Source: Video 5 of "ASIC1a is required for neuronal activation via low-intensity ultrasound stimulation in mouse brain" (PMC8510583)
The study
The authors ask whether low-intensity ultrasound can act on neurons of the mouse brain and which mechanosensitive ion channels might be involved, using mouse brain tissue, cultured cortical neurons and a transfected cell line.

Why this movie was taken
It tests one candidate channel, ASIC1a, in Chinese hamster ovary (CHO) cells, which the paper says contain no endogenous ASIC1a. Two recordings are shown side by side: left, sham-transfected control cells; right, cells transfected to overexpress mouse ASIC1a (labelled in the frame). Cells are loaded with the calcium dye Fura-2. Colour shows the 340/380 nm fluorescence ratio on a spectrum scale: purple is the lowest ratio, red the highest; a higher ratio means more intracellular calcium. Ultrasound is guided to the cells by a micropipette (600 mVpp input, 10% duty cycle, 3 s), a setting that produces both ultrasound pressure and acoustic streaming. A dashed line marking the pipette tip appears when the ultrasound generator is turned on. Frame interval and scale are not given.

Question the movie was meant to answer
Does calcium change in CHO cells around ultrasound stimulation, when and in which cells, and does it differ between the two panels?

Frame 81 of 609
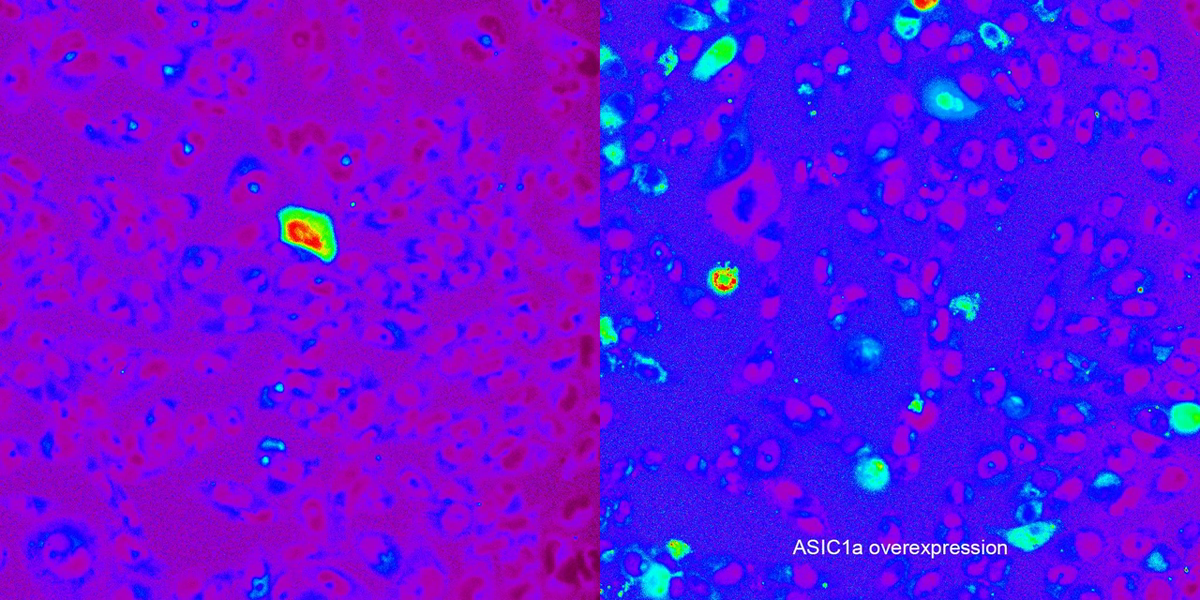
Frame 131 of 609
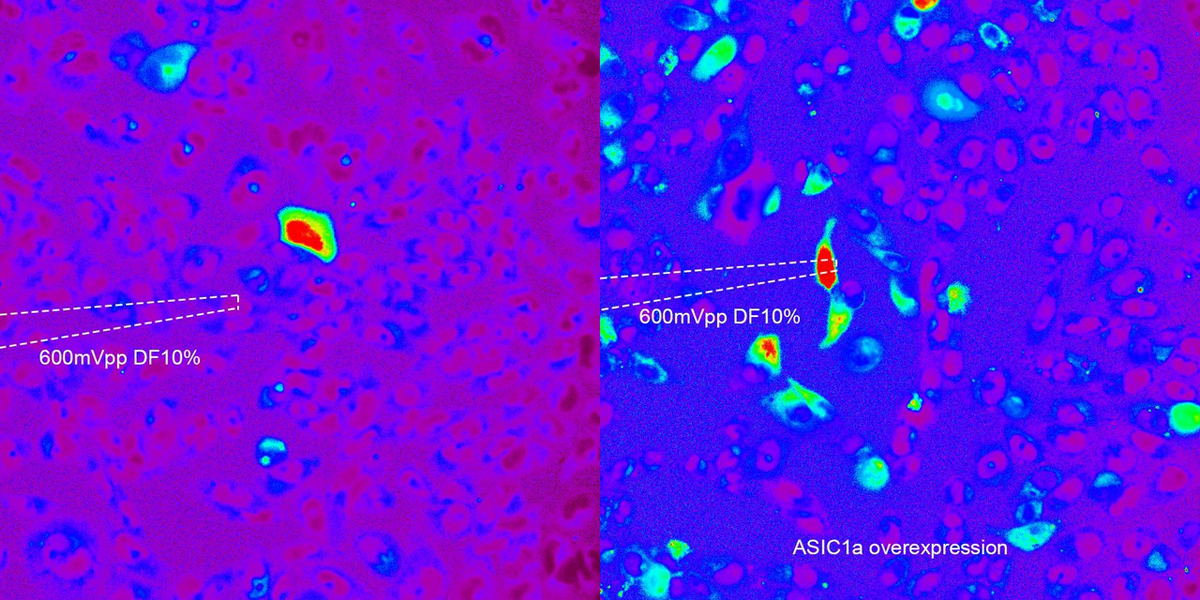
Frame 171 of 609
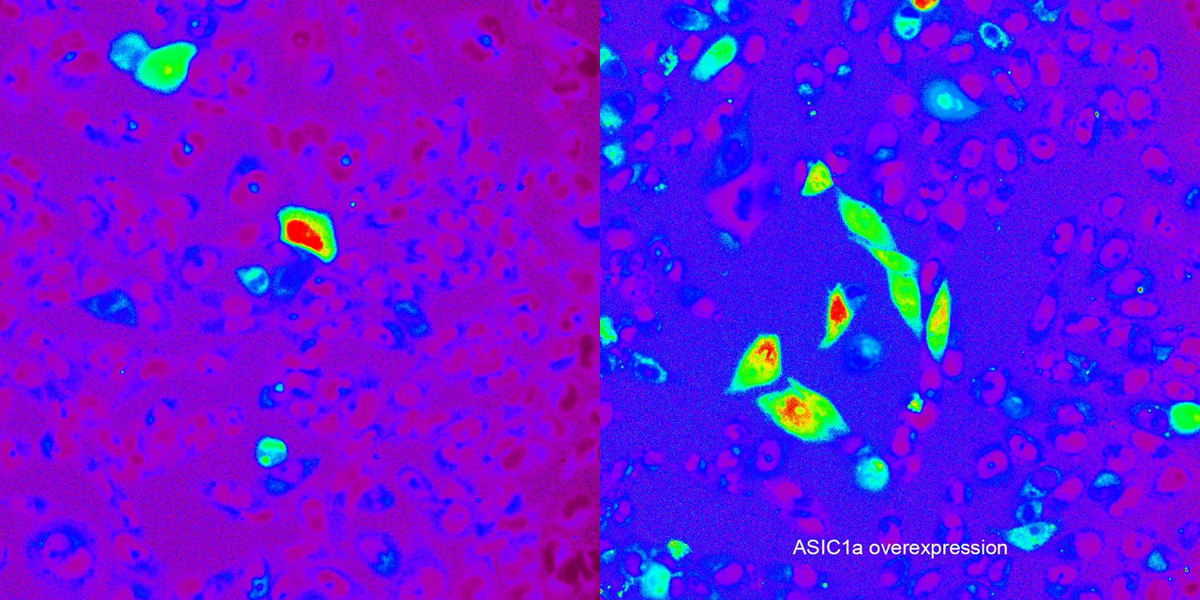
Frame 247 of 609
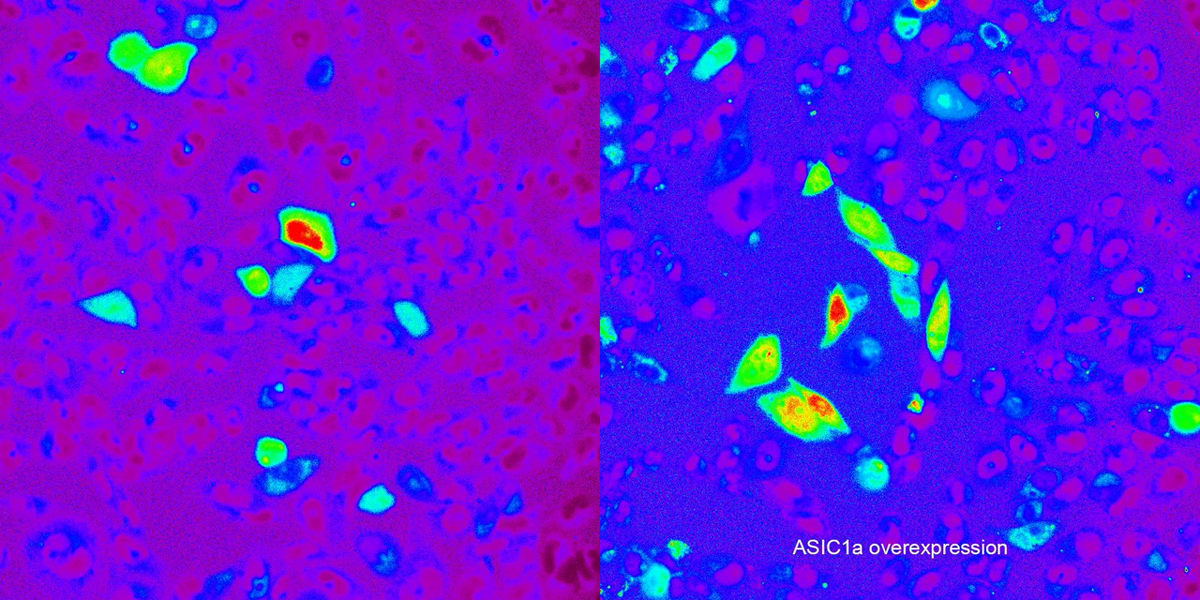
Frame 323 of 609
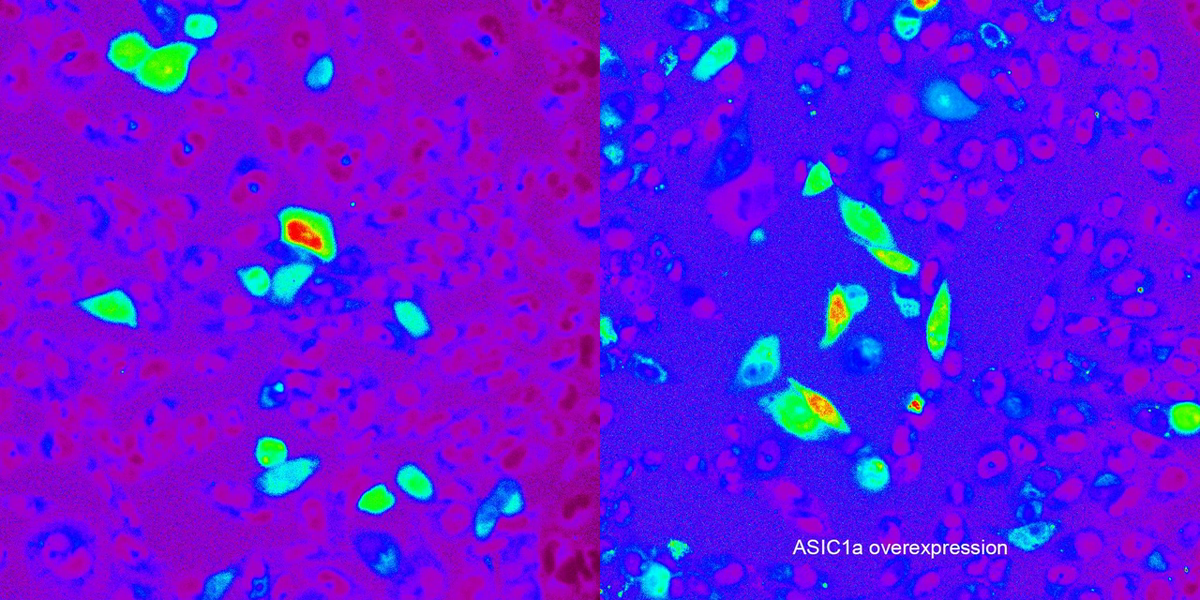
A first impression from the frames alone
Neighbours are recruited in sequence around a cell that saturated before ultrasound. Frames show the founder rising at 35-81, the small cell near it from about 104, the adjacent cell from about 155, and further touching cells from about 310 to 465. The group grows outward from a cell active before the stimulus, so it may be centred on that founder and not on the pipette. Inference: slow paracrine, junctional or injury signalling, far slower than a usual ATP calcium wave. The closeness of the pipette tip is a confound.

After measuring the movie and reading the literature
Calcium cluster is real, outward spread is not shown
In this one control dish a patch of six cells lights up one after another near a cell that was active before the ultrasound, but their order does not run outward from that cell, and three cells far away start before any of the six.

First, the limit: this is one dish, and the experiments that would identify a cause (no ultrasound, apyrase, junction blockers, deliberate injury) are not in the film.

The first reader saw a control CHO cell fill with calcium before ultrasound and its neighbours join in turn. Those events are there. The film is 61 images about one second apart, each repeated ten times. The founder starts within two seconds and is red by eight. Six of six surrounding cells scored then rise between 9 and 41 seconds, each with its own outline. The pipette mark appears at about 11 seconds. Glare and drift do not explain them. The ring round the founder is 45% responding, against 14% of the field (p=0.014). That test was chosen after seeing the patch, and it shows clustering, not cause.

What fails is the direction. A cell lying against the founder's lower edge starts at 23 seconds, after two cells further off that start at 9 and 11. Within the patch, onset correlates -0.54 with founder distance and +0.49 with tip distance, neither significant with six cells. Over 32 responders both are about zero, and responders are not unusually near an earlier one (p=0.25). An ordered spread is therefore not shown, but six cells cannot exclude a weak one.

Nor is the founder alone. Five of 33 cells cross the threshold before 10 seconds at every region size tried, against 0 of 500 silent control regions; the count falls to two or three at a stricter threshold and rises to seven or eight at a looser one. Three of the five are over 200 px away and precede every neighbour. The other 28 cells start after 10 seconds, so a delayed response to ultrasound remains possible for most of them. In the ASIC1a panel the same mapping finds an abrupt, tip-centred response.

My reading is asynchronous rises in locally responsive patches, a few beginning before ultrasound (about 0.6). Their trigger and the reason for clumping are untested. Founder influence stays near 0.12, because the local enrichment speaks for it.

The paper reports the delayed sham response and plots staggered single cells; no plotted control trace is high before ultrasound, and its CHO statistics contain nothing spatial. The nearest work opened, on PC-3 cells, shows an ordered, ATP-dependent wave from the ultrasound focus. What is left is a narrow caution: in this film, some sham-cell activity precedes the stimulus. A recording without ultrasound would show how much.

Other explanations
1. Slow paracrine, junctional or injury spread from the founder. For: ring 45% v 14%; founder first; 5 of 6 neighbours start by 24 s. Against: order not outward (rho -0.54, n=6, p=0.27), 3 distant cells earlier than any neighbour, no contagion signal (p=0.25). In the ASIC1a panel, 5 of 5 cells already hot have empty rings to about 10 s and 0-9.5% afterwards; these are a different dish and mostly long-hot cells, so weak evidence. No blocker test exists. About 0.12.
2. Tip-driven delayed response to ultrasound and streaming (the paper's reading). For: 28 of 33 cells start after 10 s; within the patch, order fits the tip nominally better (rho +0.49, p=0.33). Against: small crosses before 10 s (adjacent too at +6 for all ROI sizes); 7.5% responding within 50 px of the tip and 15% in the band away from the founder; no relation to tip over 32 cells. About 0.22 for the patch. Detection check: in the ASIC1a panel responding area goes from 0.14% at 10 s to 4.9% at 15 s, and 8 of 13 responding blobs have median onset 11-17 s near the tip, so the same mapping finds a tip-centred response.
3. Halo, drift or display saturation: saturation hides only the founder's peak; outlines, empty ring at 11 s and drift <=0.3 px exclude the rest. About 0.02.
4. Higher local cell density: baseline ratio in the ring is near the field value (21.4 v 19.6), but cells were not counted, so this is open and could explain part of the enrichment.

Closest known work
Nearest opened: PMC7325310 (passages). Focused ultrasound evokes calcium in PC-3 cells and a wave spreading from the focus, blocked by apyrase, suramin and PPADS. Same: ultrasound setting, neighbour recruitment. Differs: starts at the focus, outward, pharmacology done; here CHO, a pre-stimulus cell, no outward order.
PMC8510583 (opened): same cells; staggered delayed sham responses, no spatial order, no pre-stimulus founder.
PMC5640625 (passages): touch-evoked astrocyte waves, 9-23 um/s, gap junctions and ATP; orderly from the touched cell.
PMC2857883 (passages): ATP-dependent scrape-injury wave in A549/PC3 over about 30 s.
PMC5545605 and PMC10474472: search hits only.
What is left as new: only a description, in one dish, that 5 of 33 sham cells rise before ultrasound and that responders are enriched round one of them. No mechanism is new. The search covers open titles and abstracts only.

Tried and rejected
Superpixel segmentation failed; 33 cells were placed by hand from onset maps, and some outlines may hold two cells. Negative: onset v founder distance, onset v tip distance, nearest-earlier contagion, pair similarity; every responder ranked as source gives at most rho 0.15, founder 0.00; early cells do not have significantly richer neighbourhoods (rho -0.20, p=0.26). First check of hot cells in the ASIC1a panel was off-centre and was redone on segmented cells. Against my reading: founder-ring enrichment (p=0.010-0.040), 59% v 15% at equal tip distance, 28 of 33 cells starting after 10 s, threshold dependence of the early count (2-8 of 33). Against the tip: no field-wide tip correlation. Six patch cells are too few for either order test, so absence of order is not proof of no spread.

